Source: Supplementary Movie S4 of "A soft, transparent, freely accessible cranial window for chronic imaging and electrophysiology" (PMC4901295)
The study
The authors replace part of the skull of rats and mice with a soft sheet of silicone (PDMS) and test whether it can serve as a cranial window for long-term imaging, recording and injection. In mice the sheet covers a circle of cortex about 4-5 mm wide, over the somatosensory area, with the dura left in place.

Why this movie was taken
It is part of the long-term imaging tests in mice. The cortical surface of a living Cx3Cr1-GFP+/- transgenic mouse is filmed through the window with a fluorescence microscope, 25 weeks after implantation. GFP (green) is expressed in microglia. Dextran-rhodamine, a red-orange fluorescent dye, was given beforehand to label the blood plasma. It is a single view, a small colour picture in a white frame. No clock or scale bar is visible in the frames supplied, and the frame interval and whether the mouse was anaesthetised are not stated for this movie.

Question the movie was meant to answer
What can be seen of the cortical vessels, their contents and the surrounding tissue through the window at this time, and does anything move?

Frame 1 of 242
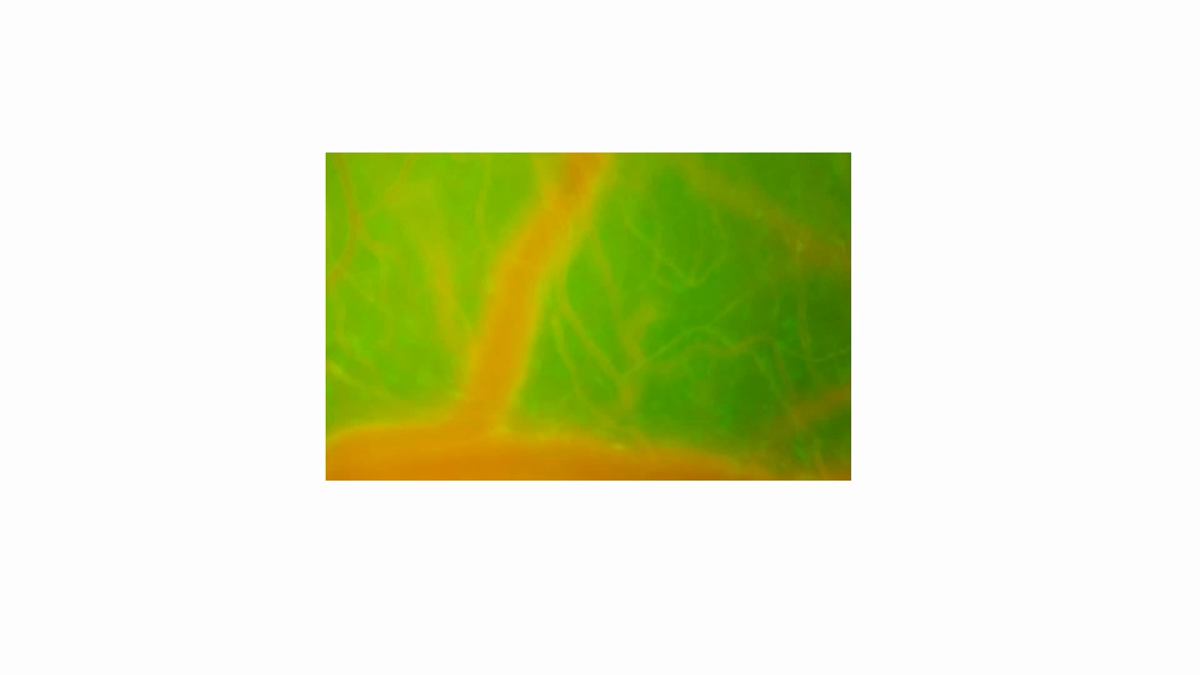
The cortical surface under this window is supplied by a network of pial vessels lying on the brain, with the dura and its own small vessels above them. Arteries feed the capillaries and veins drain them. Dextran-rhodamine marks the plasma, and because red cells exclude the dye, moving cells should appear as darker gaps or streaks, so the movie can test whether blood still flows 25 weeks after implantation. Cx3cr1-GFP marks microglia, which normally survey the tissue with fine processes, and also macrophages of the meninges and vessel walls.

The vessels are filled with labelled plasma: a wide trunk receives or gives off a thick branch, and thin, winding vessels thread the tissue between them. The trunk and branch are probably veins, given their width, but only flow direction could settle that. Some of the fine vessels may be dural, while the more blurred ones probably lie deeper. Dye is concentrated along the vessels, with no obvious local leak, although out-of-focus light would hide a slow one. The GFP signal is mostly a diffuse haze from many layers; a few small bright spots near the trunk and in the darker tissue could be microglia or macrophages, but no branched processes are resolved. One frame cannot show whether the blood is moving.

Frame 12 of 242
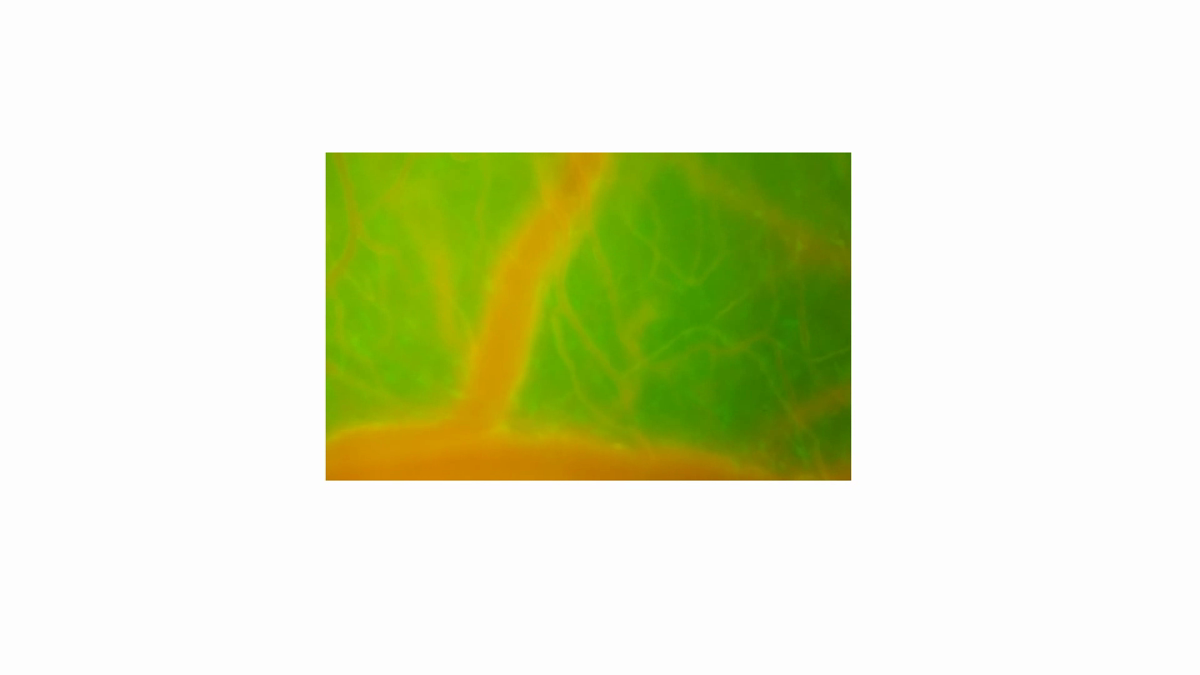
Blood is flowing in the thin vessels, because stretches of differing content travel along them while the walls stay fixed. As the movie begins, a plasma-rich stretch lies in a thin vessel on the side of the thick branch away from the darker tissue. Within about four frames it advances to the corner where the branch meets the trunk, and a dimmer stretch, probably richer in dye-excluding red cells, follows it. A second bright stretch runs through a winding vessel farther out, away from the trunk, and leaves the view. A focus change could dim a vessel but could not carry an edge along it.

A small vessel bringing blood to a larger one suggests that the trunk and branch are veins, although it could instead cross the corner at another depth. They look evenly filled, because many red cells overlap across a wide vessel. The thin loop and V-shaped vessels show no clear travelling stretch. The spot at the trunk's edge stays put, fitting a resident macrophage, microglial cell or adherent monocyte.

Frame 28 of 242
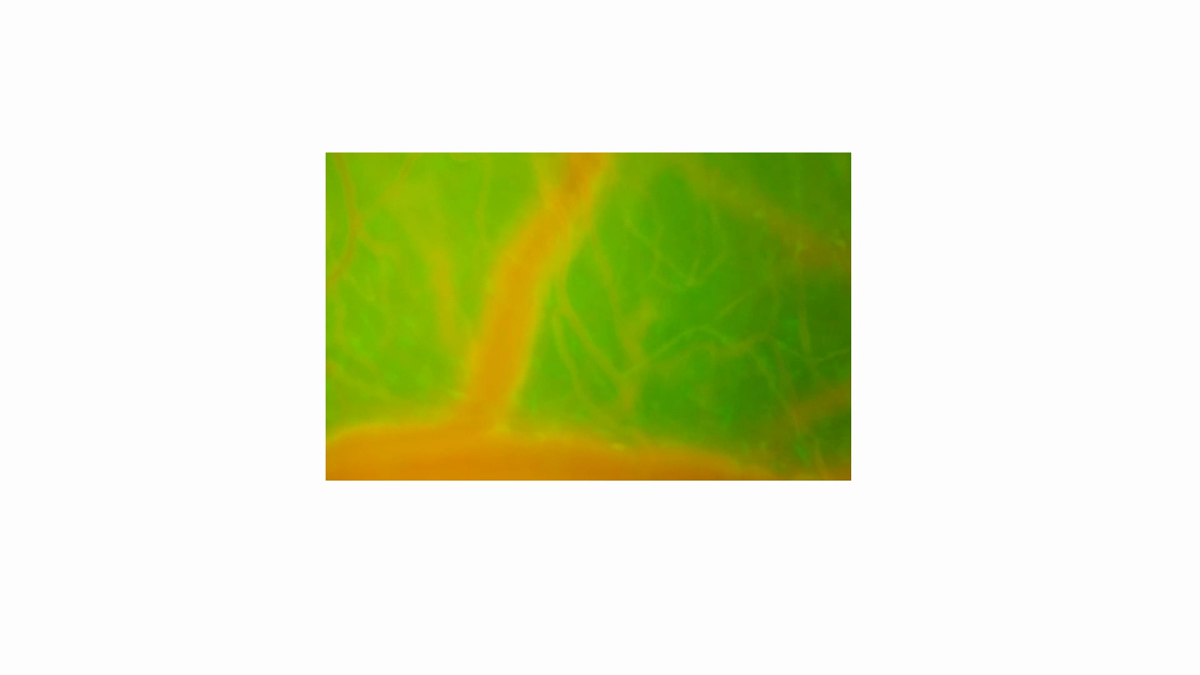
The fine vessels carry blood through a quieter spell. Late in the interval a short bright stretch climbs the outermost limb of the V, away from the point where its limbs meet. A few frames later another runs along the slender vessel near the darker edge, past the GFP-like spots and toward the trunk side of that edge. Each moves within a fixed vessel, so plasma gaps passing between red cells explain them better than focus. They are short enough that a GFP-positive monocyte remains possible.

Most other fine vessels, including the thin loop, the arch and the vessel below it, change no more than frame-to-frame noise. Steady contrast does not mean stalled blood, since a vessel with closely and evenly spaced red cells would also look constant.

The trunk and branch keep their calibre, no local dye leak appears, and the spot at the trunk's edge and the spots in the darker tissue hold their positions, again fitting resident macrophages or microglia.

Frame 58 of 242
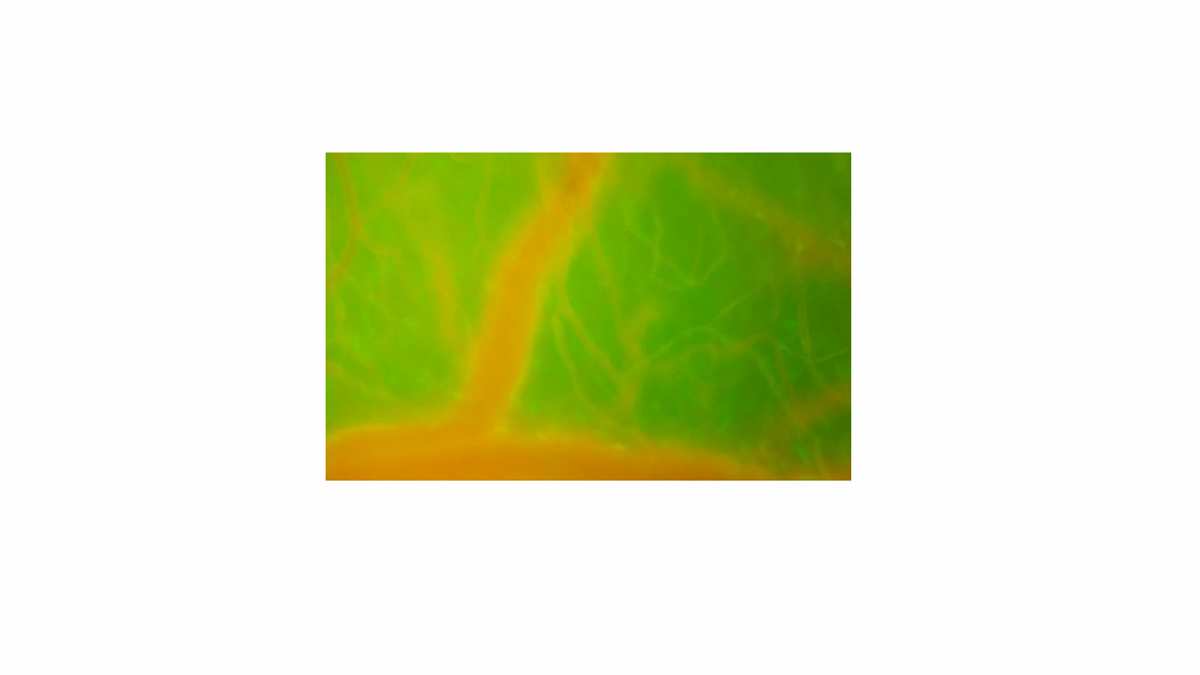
Plasma-rich and red-cell-rich columns of blood now follow one another through the slender vessel near the darker edge. A bright column enters beside the broad blurred vessel and runs past the GFP-like spots toward the trunk side of the darker edge. A dimmer column takes the same course, then a second bright one. Because dextran-rhodamine fills plasma and red cells exclude it, this alternation reports changing red-cell content. Each column advances about 0.4 branch widths per frame, so blood keeps moving in one direction.

The V receives the same sequence at nearly the same time: blood comes down its middle limb, rounds the point and leaves mainly by the limb nearer the branch. The two paths therefore probably share a parent vessel out of view. Unequal sharing of red cells where vessels divide is known in cortical networks (PMC6750893) and could make such columns, although this movie does not show where they form. On the other side of the branch, a bright stretch also runs through the winding vessel and away from the trunk.

The trunk-edge spot stays in place.

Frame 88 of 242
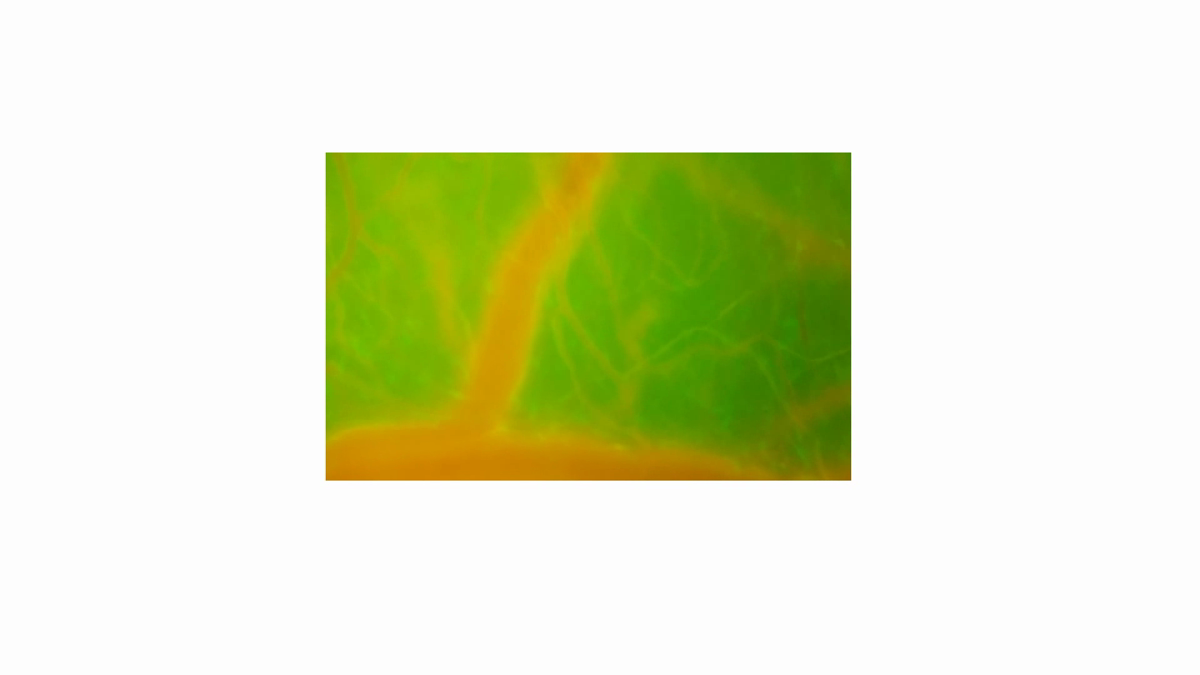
Flow is plain in the slender vessel, where the sharpest boundary yet between plasma and red cells sweeps along it. A dim, red-cell-rich column passes first. A bright plasma column about two branch widths long then travels past the GFP-like spots toward the trunk side of the darker edge, and another dim column pushes in behind it. The boundary moves about 0.4 branch widths per frame, as before, so the speed is steady while the red-cell content swings widely. The bright column is many times longer than the vessel is wide, too long for one passing monocyte.

The V again receives matching columns, down its middle limb, round the point and up the limb nearer the branch, which strengthens the case for a shared supply. On the other side of the branch, a bright stretch appears in one fine vessel, then in the curved vessel below, then in the winding one, probably as a single column passing through. The vessel running to the trunk-branch corner also carries a faint bright stretch toward it.

The spot at the trunk's edge remains in place, and no local dye leak appears.

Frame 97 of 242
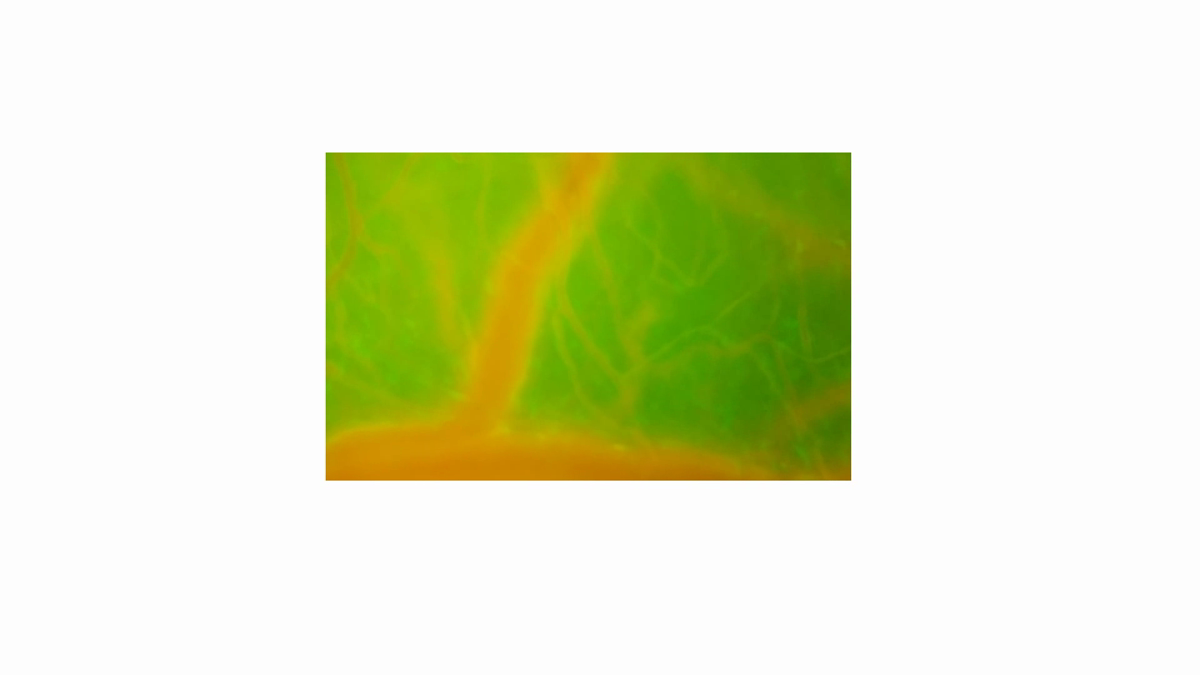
The red-cell-rich column behind the last plasma stretch now clears the slender vessel. Its dim trailing end moves past the GFP-like spots and out along the same course, and the vessel then returns to its usual, moderately filled look. A stalled column would have stayed, so this shows red cells being carried on. The matching dim column leaves the V by the limb nearer the branch at the start of the interval, as expected if both paths are fed from the same source.

After that, no strong column enters either path. Their contents are more evenly mixed, which hides movement without showing that it has stopped. Small contrast differences along the arch, the vessel below it and the thin loop stay close to noise and carry no clear message about perfusion.

The trunk and branch keep their calibre. The GFP-like spots, including the one at the trunk's edge, hold their positions and still fit resident macrophages or microglia, and no local dye leak appears.

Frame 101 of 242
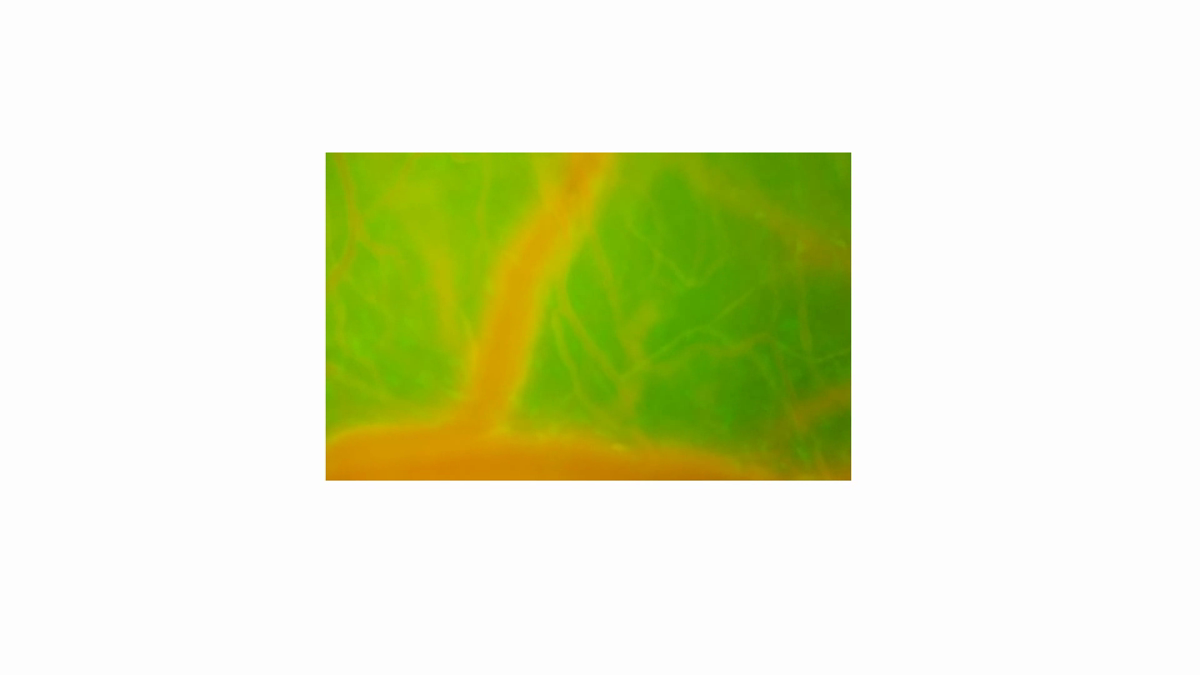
The slender vessel and the V hold evenly mixed blood over these few frames, with no strong plasma-rich or red-cell-rich column passing. Flow has probably not stopped there: when red cells are spread evenly, nothing marks their movement at this resolution.

On the side of the branch away from the darker tissue, a faint plasma stretch moves along a vessel near the edge of the view, away from the trunk. That vessel lies outside the group that fills from the V's side, so its timing is separate from theirs.

What I called one winding vessel is at least two, an arching one and a lower one that meet near the junction beside the branch, so overlap explains some of its earlier patchiness. Small differences in the V, the thin loop and the GFP-like spots stay within frame-to-frame noise.

The trunk and branch keep their calibre, the spot at the trunk's edge stays put, and no local leak appears.

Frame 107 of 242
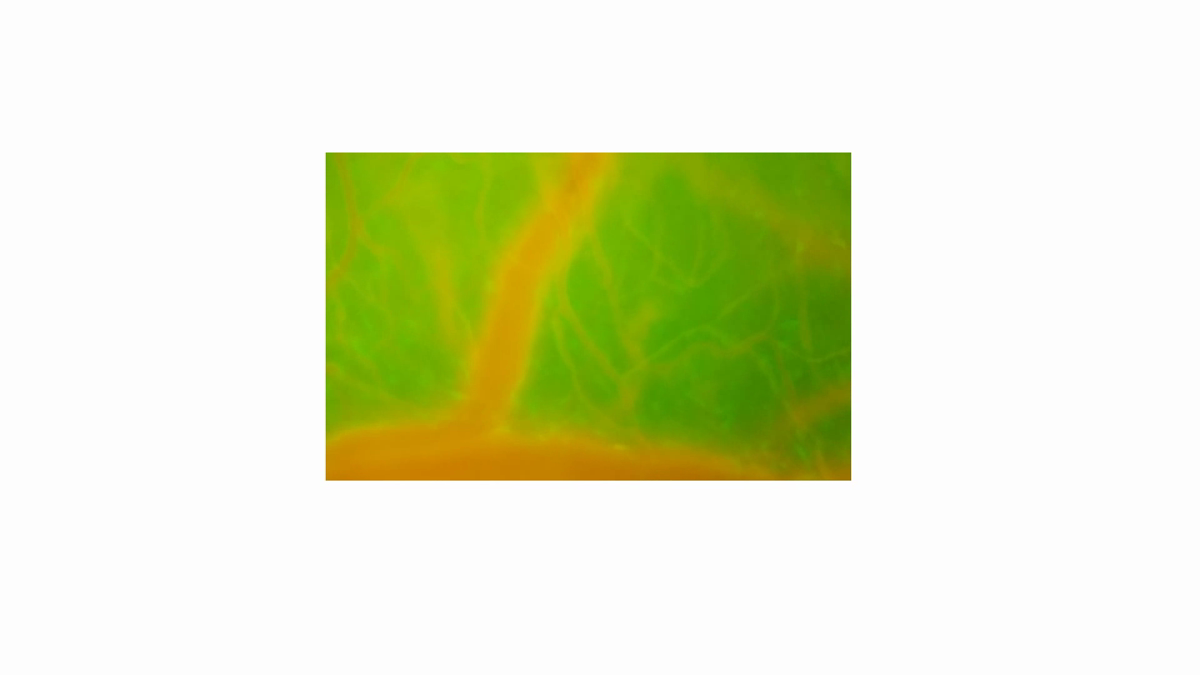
The cortical vessels remain evenly filled for most of this short interval, and then a short plasma-rich stretch starts down the middle limb of the V, the same entry used by earlier columns. It is too brief and weak to count as a surge, but its position within the fixed vessel fits blood arriving from the shared supply. The slender vessel shows no strong column.

The trunk and branch hold their calibre. In awake mice, slow rhythmic changes at 0.05-0.25 Hz have been traced to arterial walls (PMC12361817), so steady width fits veins. Because the frame interval is unknown, the interval may be too short to show such a cycle.

Contrast in the thin loop and the GFP-like spots varies only within noise, giving no reason to invoke altered perfusion or tissue movement. The spot at the trunk's edge stays put, and no new local leak appears.

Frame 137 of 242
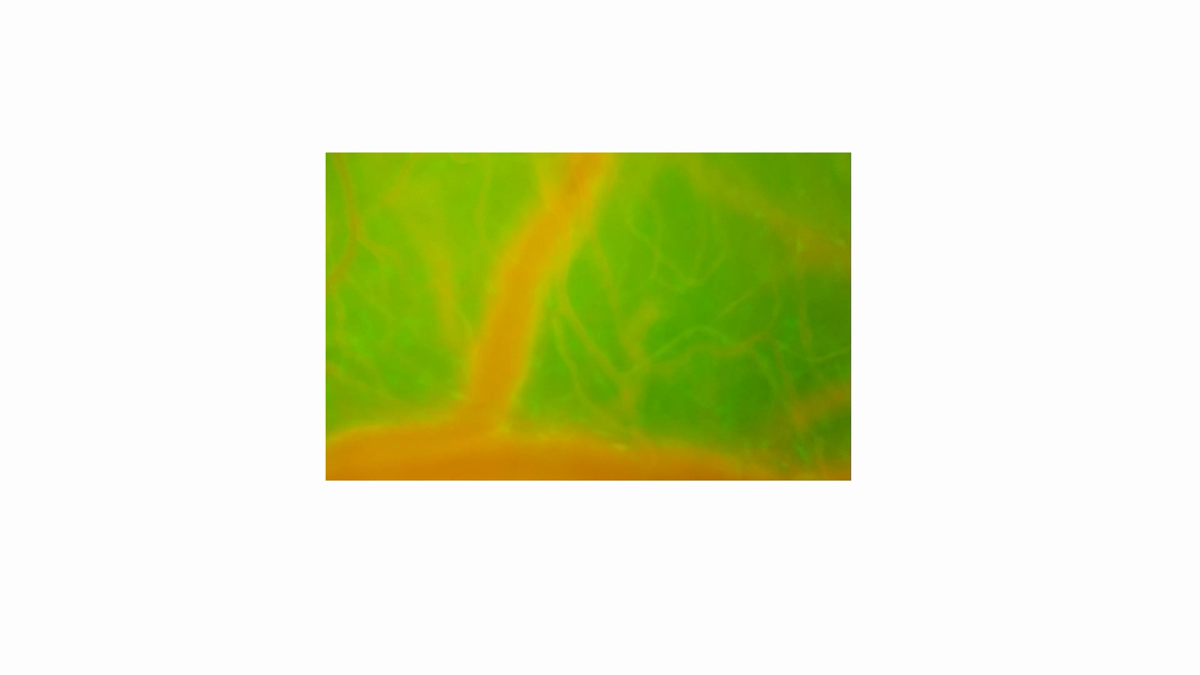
Blood keeps moving through the fine vessels in small, separate stretches rather than long columns. At the start, the plasma-rich stretch in the V rounds the point and appears in the limb nearer the branch, confirming the direction seen before. On the other side of the branch, short plasma stretches twice move along a vessel near the edge of the view, away from the trunk. The slender vessel near the darker edge stays evenly mixed throughout, so its strong alternation is intermittent.

As the interval ends, a dim, red-cell-rich column enters the vessel that climbs from the darker edge toward the bend of the lower vessel, with a brighter stretch ahead of it. The arching vessel beside the lower one changes little, and no reversible shift affecting both is evident, so breathing or pulse need not be invoked.

The trunk and branch keep their calibre, the spot at the trunk's edge stays put, the GFP-like spots hold their positions, and no dye spreads locally into the tissue.

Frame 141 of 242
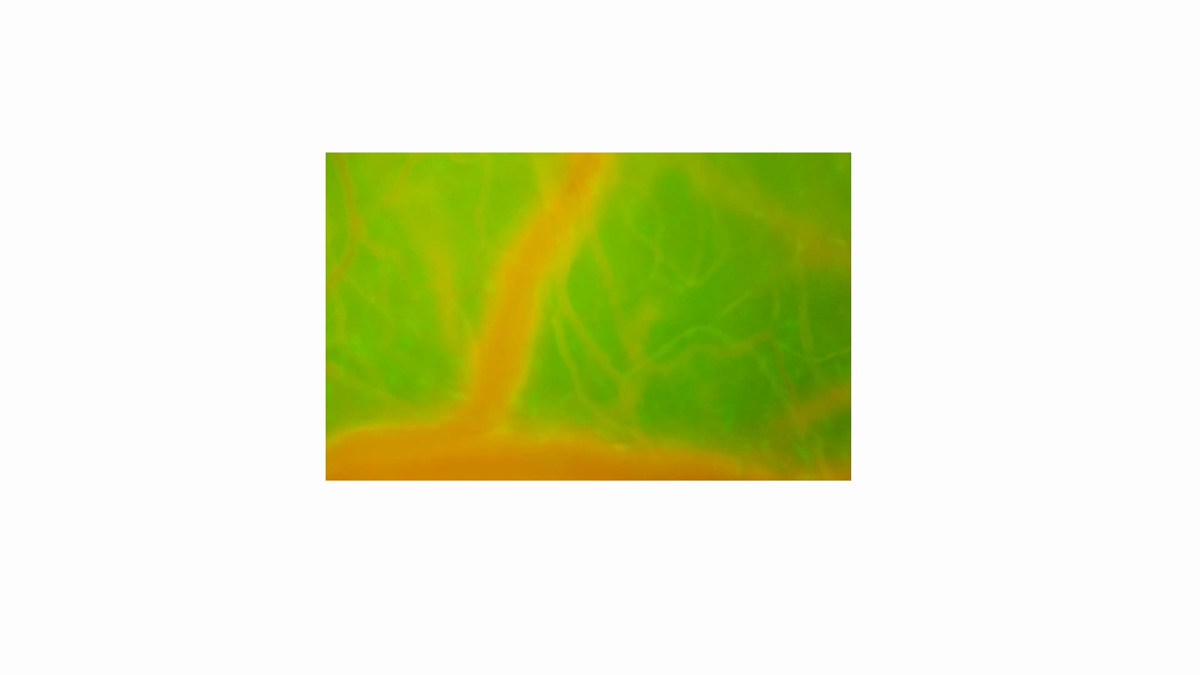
A red-cell-rich column is travelling from the darker edge toward the lower vessel. Over these few frames its dim stretch climbs the straight vessel that feeds the lower vessel's bend, following a short brighter stretch. The vessel dims only where the column lies and its path stays fixed, so moving red cells explain the change and a loss of focus does not. The column heads toward the junction beside the thick branch, away from the darker edge and against the direction of blood in the nearby slender vessel. Neighbouring thin vessels here therefore carry blood in different directions, as would be expected in a network with several inflow and outflow paths.

The arching vessel and the fine vessel rising from it vary only within noise. The lowest GFP-like spots flicker without a lasting change, and no cell clearly moves.

The trunk and branch keep their calibre, the spot at the trunk's edge stays put, and no new local dye leak appears.

